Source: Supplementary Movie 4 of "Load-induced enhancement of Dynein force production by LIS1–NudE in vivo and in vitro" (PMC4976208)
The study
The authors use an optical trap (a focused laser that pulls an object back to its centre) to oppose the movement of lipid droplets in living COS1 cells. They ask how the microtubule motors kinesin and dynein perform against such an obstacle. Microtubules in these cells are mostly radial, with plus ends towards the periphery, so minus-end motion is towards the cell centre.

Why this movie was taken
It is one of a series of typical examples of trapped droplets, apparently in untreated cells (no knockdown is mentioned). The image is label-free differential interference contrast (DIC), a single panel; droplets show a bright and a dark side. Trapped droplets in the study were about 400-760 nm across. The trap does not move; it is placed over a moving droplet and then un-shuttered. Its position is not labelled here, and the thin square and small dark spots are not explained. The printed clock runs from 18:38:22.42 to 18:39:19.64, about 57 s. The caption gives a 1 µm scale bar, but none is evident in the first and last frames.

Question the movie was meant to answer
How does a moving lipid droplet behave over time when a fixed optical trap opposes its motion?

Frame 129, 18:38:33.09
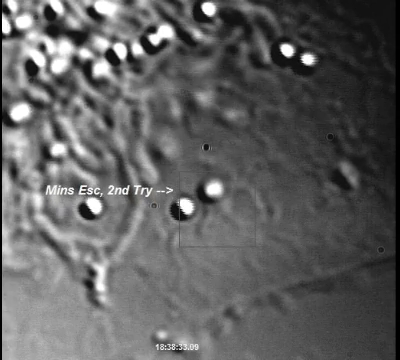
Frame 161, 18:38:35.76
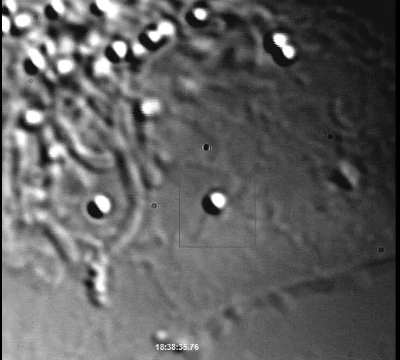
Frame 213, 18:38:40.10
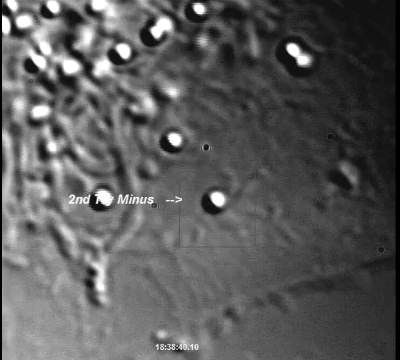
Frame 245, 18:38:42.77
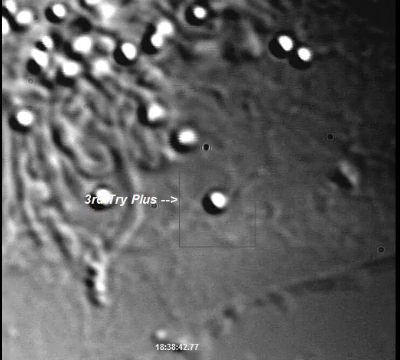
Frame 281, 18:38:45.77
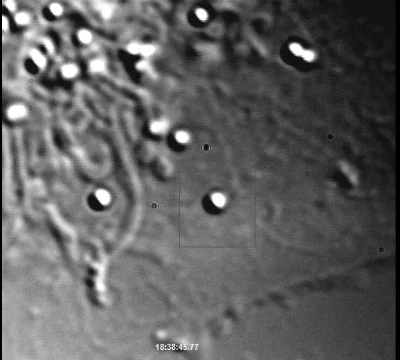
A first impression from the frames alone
Both droplets escape along nearly the same line, and the first comes back out along part of it. Seen: on the sheets, the first droplet (about 18:38:32-33.8) and the second (about 18:39:14.8-17.9) pass through almost the same places as they leave, and the first droplet's outward return begins close to the same line. Inference: one persistent microtubule or bundle may run through the trap and serve both cargoes in both directions. If so, the two attempts were made on a similar local track, and differences in outcome reflect the motors on each droplet more than the track. The second droplet slowed at about two widths out, where the first kept running, which would then point to a difference in motor number or in new obstacles. Alternative: radial microtubules all point roughly this way, so different tracks could look alike.

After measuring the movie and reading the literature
Two droplets leave one trap along similar lines
In one movie, two fat droplets held one after the other in the same laser trap left it 44 seconds apart in nearly the same direction, on paths a few hundredths of a micrometre apart for the first 1.5 micrometres before parting, but the cell tracks were not visible, so one shared track is likely and not shown.

The tests that would settle this, labelled microtubules in the same cell and more pairs of droplets, could not be run. The claim rests on one pair in one cell, noticed after the fact. The files captioned as microtubule movies that I opened show trap experiments, and none of five other movies has a second trapped droplet.

Two lipid droplets left one fixed trap 44 s apart. Near the trap their paths agree: 23 of 26 points within 20 pixels of the centre lie within 0.6 pixel of the first path. Farther out agreement weakens. At 20-39 pixels only 2 of 4 points do, and a second way of locating the droplet gives a median offset of 1.5 pixels, roughly 60 nm; beyond 39 pixels the median is 2.3 pixels or more. Drift of 0.8-2.5 pixels is as large as these offsets. My first statement of 0.6 pixel throughout was too strong.

Direction is the better evidence. Both turn from about 62 to 52 degrees, matching within about two degrees. The first droplet's earlier failed try and the second's long fourth try have nearly the same axis, although the second had arrived from 17-35 pixels to one side. I measured how alike other droplet runs are: their axes spread by about 40 degrees (10 runs near the trap), and different tracks agree within 5 degrees in 1 of 42 nearby pairs and 37 of 716 overall; the same detector found both escapes. So direction is not trivially shared, though this sample is small, pairs are not independent and stricter settings leave 4-6 nearby runs.

One local track is therefore the likeliest reading, at about 55%. Parallel filaments 50-100 nm apart would look the same, and the trap forces the common start.

The return is loose: 18 of 40 points within 2 pixels, up to 5.9, at 70-117 pixels from the trap, after an identity gap. It does not show two-way use of a filament. Nor is motor number shown to explain the second droplet's slowing from 1.4 to 0.2 µm/s: it slowed where it turned off, and the first had left while the second was entering.

A single droplet repeats its own line in two of five other movies, not in two, and one is uninformative.

Figures 1-3 and Supplementary Figures 1 and 3 show no path overlays. Repeated use of a subset of microtubules by Kinesin-1 in COS cells is known. What is new is one suggestive pair.

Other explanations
1) Different, nearly parallel microtubules with the trap giving the common start: about 35%. For: no label; offsets of 25-60 nm, growing with distance; D2 parts from the line; droplets were chosen where traffic is mostly radial (Note 2). Against: nearby droplet axes here spread by 40°, so agreement in direction is not automatic (small sample). This null tests angle only and cannot exclude parallel filaments 50-100 nm apart.
2) A shared optical or mechanical effect (springing free, defocus) makes both bend alike: about 10%. For: the turn starts near r 16-23 px in both, and both defocus. Against: escapes in other movies turn by different amounts and signs, e.g. s8 80 to 74, s12 68 to 85, s13 -102 to -79.
3) For D2's slowing: crossing, change of track, obstacle or fewer motors: cannot tell. It slows where it turns off. D2 was falling into the trap while D1 left (frames 109-137), so the two were not under like loads.

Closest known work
Nearest: PMC2749942 (opened by passages): in COS cells single Kinesin-1 motors move repeatedly on a few tracks, a subset of microtubules marked as stable. Left as new: only that two droplets, one after the other in one trap, left inward on closely similar paths (1 pair), with no microtubule image.
PMC5482975 (opened by passages): endolysosomes on imaged microtubules pass, pause, switch or reverse at intersections; most separations are under 250 nm. It could account for D2's slowing; no trap, other cargo.
PMC3069964 (opened by passages): reads organelle paths as microtubule shape; no reuse found in those passages.
PMC6335402 (opened by passages): follow-up on force adaptation in COS-1; no shared-track statement in passages returned.
PMC4976208: the source.

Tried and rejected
Off-centre template and jump-capped tracker, replaced in a check. First direction null found only 5 runs and missed the escapes near the trap, so it counts for nothing; redone with a looser threshold until both escapes were found. My earlier guess using assumed angular spreads is replaced by that measured null. Edge patch as drift marker rejected (correlation 0.73). D2's small early tries rejected as an axis test. The earlier claim of 0.6 px to r = 39 px withdrawn.

